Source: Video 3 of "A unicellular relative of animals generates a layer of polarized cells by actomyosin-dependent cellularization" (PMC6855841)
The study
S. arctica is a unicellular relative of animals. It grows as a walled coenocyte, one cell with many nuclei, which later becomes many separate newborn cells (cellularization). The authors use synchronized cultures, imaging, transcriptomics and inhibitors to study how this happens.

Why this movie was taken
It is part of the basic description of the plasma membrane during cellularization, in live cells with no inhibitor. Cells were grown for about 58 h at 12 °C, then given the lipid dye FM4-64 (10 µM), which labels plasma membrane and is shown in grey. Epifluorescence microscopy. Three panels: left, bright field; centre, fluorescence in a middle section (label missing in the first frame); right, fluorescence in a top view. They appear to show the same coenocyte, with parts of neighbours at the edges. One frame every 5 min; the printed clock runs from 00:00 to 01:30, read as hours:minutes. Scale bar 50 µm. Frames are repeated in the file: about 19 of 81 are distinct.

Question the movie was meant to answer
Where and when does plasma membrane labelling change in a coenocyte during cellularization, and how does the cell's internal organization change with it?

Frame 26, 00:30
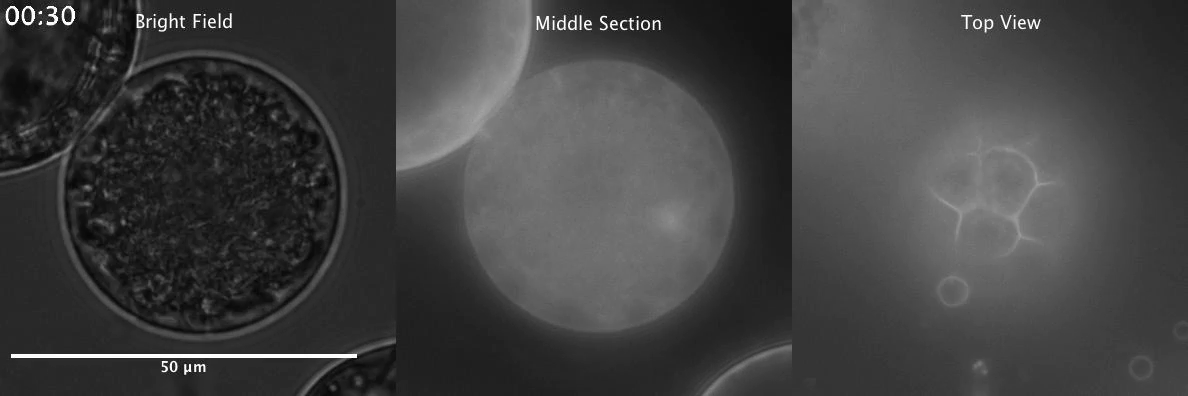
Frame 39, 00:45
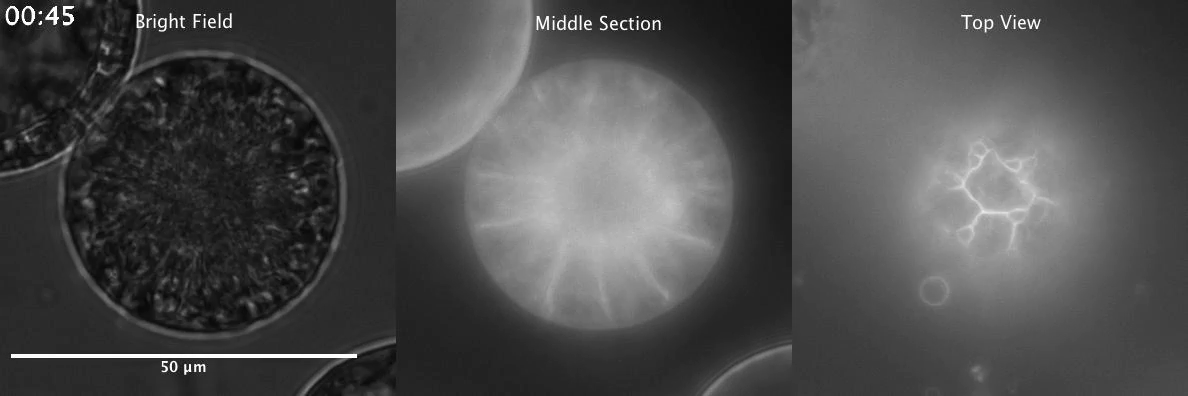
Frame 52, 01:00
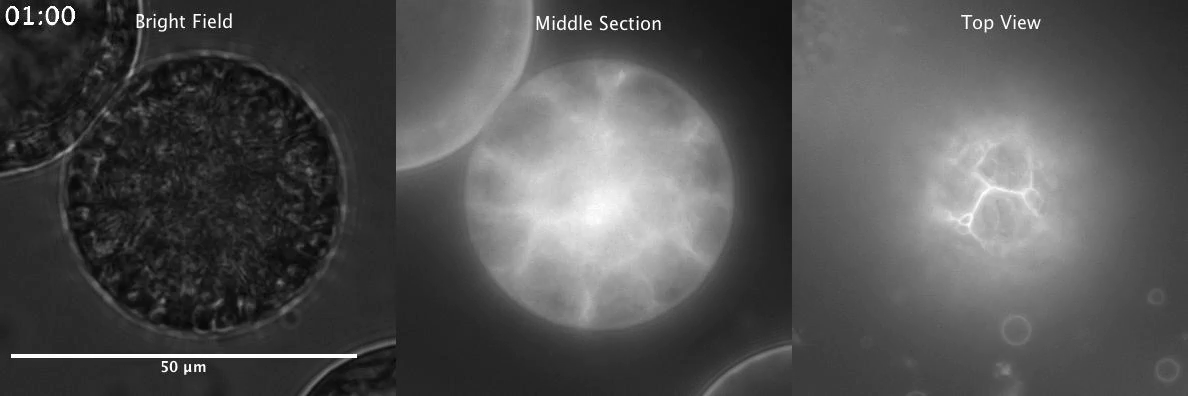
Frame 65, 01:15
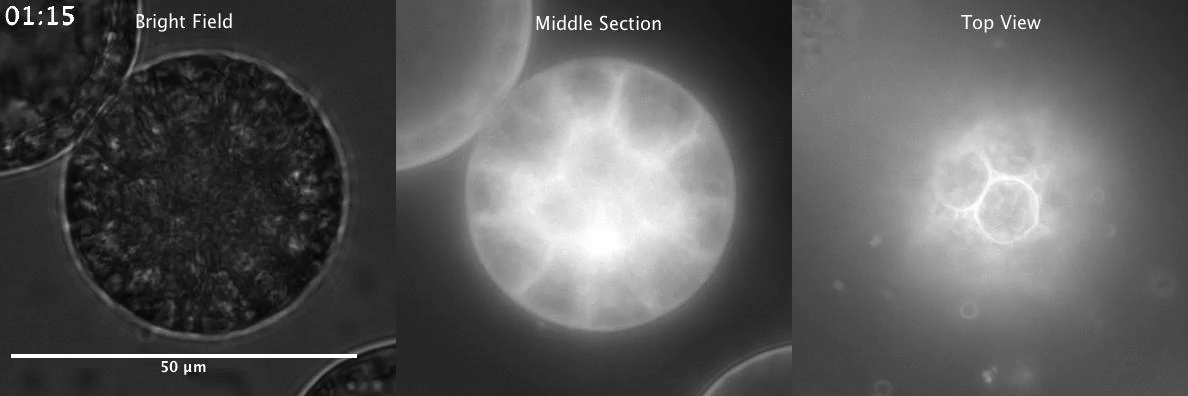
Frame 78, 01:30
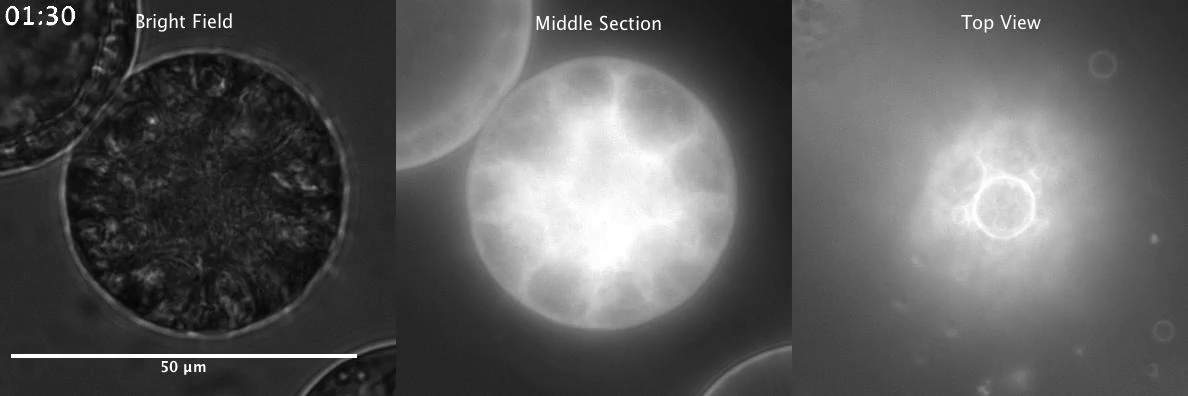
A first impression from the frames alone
Rounding may force a single layer to become several layers, because round cells cannot all fit at the wall. Seen: narrow columns all around the rim at 00:45 give way to fewer, broader, rounded peripheral domains by 01:10-01:15, with dye-poor domains also inside the ring. The wall diameter stays near 40 µm. Inference from geometry: about 9 µm spacing on a 40 µm sphere gives roughly 70 columns, while a shell of 9 µm spheres lying against the wall holds only about 40-45. If column volume is conserved and cells round to about 9 µm, a sizeable fraction must move inward. Crowding under a fixed wall could therefore drive internal rearrangement without directed migration. This revives the inward-movement idea that note 6 left unsupported.

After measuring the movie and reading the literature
One cell layer becomes several at flip
In both untreated living coenocytes that could be counted, about a quarter fewer cells are seen around the wall after the cell layer reorganizes, and fixed images show cells inside afterwards, as simple space-filling would predict, but nothing here shows that rounding pushes them there.

Sphaeroforma builds its young cells by growing membrane inward from the wall, so that before flip the coenocyte is a single sheet of columns pointing at the centre. The first reader saw narrow rim units become fewer and broader, and proposed that rounding cells cannot all fit against the wall.

What the causal claim needs is missing: no 3D count before and after flip, no tracked cell, no size series. None can be made from these files.

The observation holds in 2 of 2 untreated live coenocytes that can be counted across flip. In Video 4 the rim falls from about 21 units to 15-18 at every threshold, and the top view from 14 cells to 10 in the same disc. In Video 3 it falls from 13-14 to 10 at a near-constant wall radius, but almost vanishes at the strictest threshold. One blebbistatin coenocyte that never flips keeps 19-23 units. Pale inner domains in Video 3 could be blur; fixed post-flip coenocytes show inner cells in 2 of 3 midsections examined closely, the third being unresolved.

The interpretation is partly supported. Its numbers were off: the 9 µm rim spacing is a chord, so Video 3 held about 41 columns, not 70. With that corrected, packing is still compatible: equant spheres in a ball leave about a fifth inside at 41 cells and over a third at 100, and one confocal section suggests about 28% (by eye, my correction). But this is nearly a geometric necessity, because columns reaching the centre cannot become equant in the same ball unless some leave the wall. It does not identify what moves them.

Several measurements go against rounding as the driver. In Video 3 rim units are lost by 01:00, while top-view junctions are straight; a round cell is clear at 01:10. In Video 4 loss begins while columns still show, and outline circularity barely changes (0.74 to 0.76). One confocal coenocyte labelled pre-flip already has inward nuclei. Soft spheres in my model stayed at the wall rather than being expelled. None is decisive, given 5 min sampling, few coenocytes and a crude model.

The structural change is in the source paper, in text and in its model figure. The wall counts and packing estimate were not found there, nor in the passages read of a later study of the same organism; crowding-driven layering is known in epithelia. What remains is an untested prediction that the inner fraction rises with cell number; the two rim ratios, both about 0.75, give it no support.

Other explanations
1. Active internalisation or loss of wall attachment before rounding (about 0.35). For: rim loss precedes clear rounding by about 10 min in Video 3 and starts among columns in Video 4; Video 8 has neither flip nor rim loss. Against: 5 min sampling, epifluorescence, no cell tracked; untested mechanism.
2. Inherited staggering: columns already have nuclei at different depths (about 0.25, overlaps with 1). For: Fig. 2B V, one coenocyte, possibly tilted section. Against: Fig. 2B IV and Video 5 show an ordered single layer.
3. Partitions lost or cells fused (about 0.05). Against: cells clear enough to judge in Fig. 2B VI each show one nucleus.
4. Blur, focus or contrast (about 0.1 for the whole effect). For: Video 3 drop nearly vanishes at 1 SD; centre saturates; early post-flip Fig. 2-S1D centre unresolved. Against: Video 4 drop at all thresholds, profile SD unchanged at about 0.06, confocal inner nuclei.
5. Video 8 does not separate causes: short columns leave a big central cell, and myosin could be needed for movement as well as for column growth.

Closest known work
Nearest: PMC6855841 (source, opened): the same layer-to-packed-cells change at flip, drawn in Fig. 6D. Left over: the wall-cell counts in two coenocytes and the packing estimate.
PMC13710129 (opened, passages): same organism; at Flip cells 'rapidly detach from one another'; furrow spacing, length and time to Flip measured; no wall count or inner fraction in the passages read.
PMC13768340 (opened, passages): crowding and foam geometry make an MDCK monolayer stratify by nucleation and growth; same physical kind, but an adherent planar sheet, not a walled sphere.
PMC4034423 (opened, passages): mouse morula inside/outside cells, with geometry raised as a possible influence; involves divisions.
PMC6013282, PMC12122012: seen in search, not opened.

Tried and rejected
Automatic watershed of top views: over-split, no clear trend; replaced by hand-seeded watershed, seeds by eye and not blind. Top-view area as a clean measure: confounded by depth. Soft-sphere model started at the wall: stays jammed, depends on weak noise and soft contacts, so it neither proves nor excludes buckling of real cells. Tiling formula on post-flip rims: cells are no longer columns, so no wall-cell total is quoted. Video 7 replicates: panels too small. 70 columns: chord/spacing mix-up. Nuclear positions are by eye because figure files were not available to scripts.

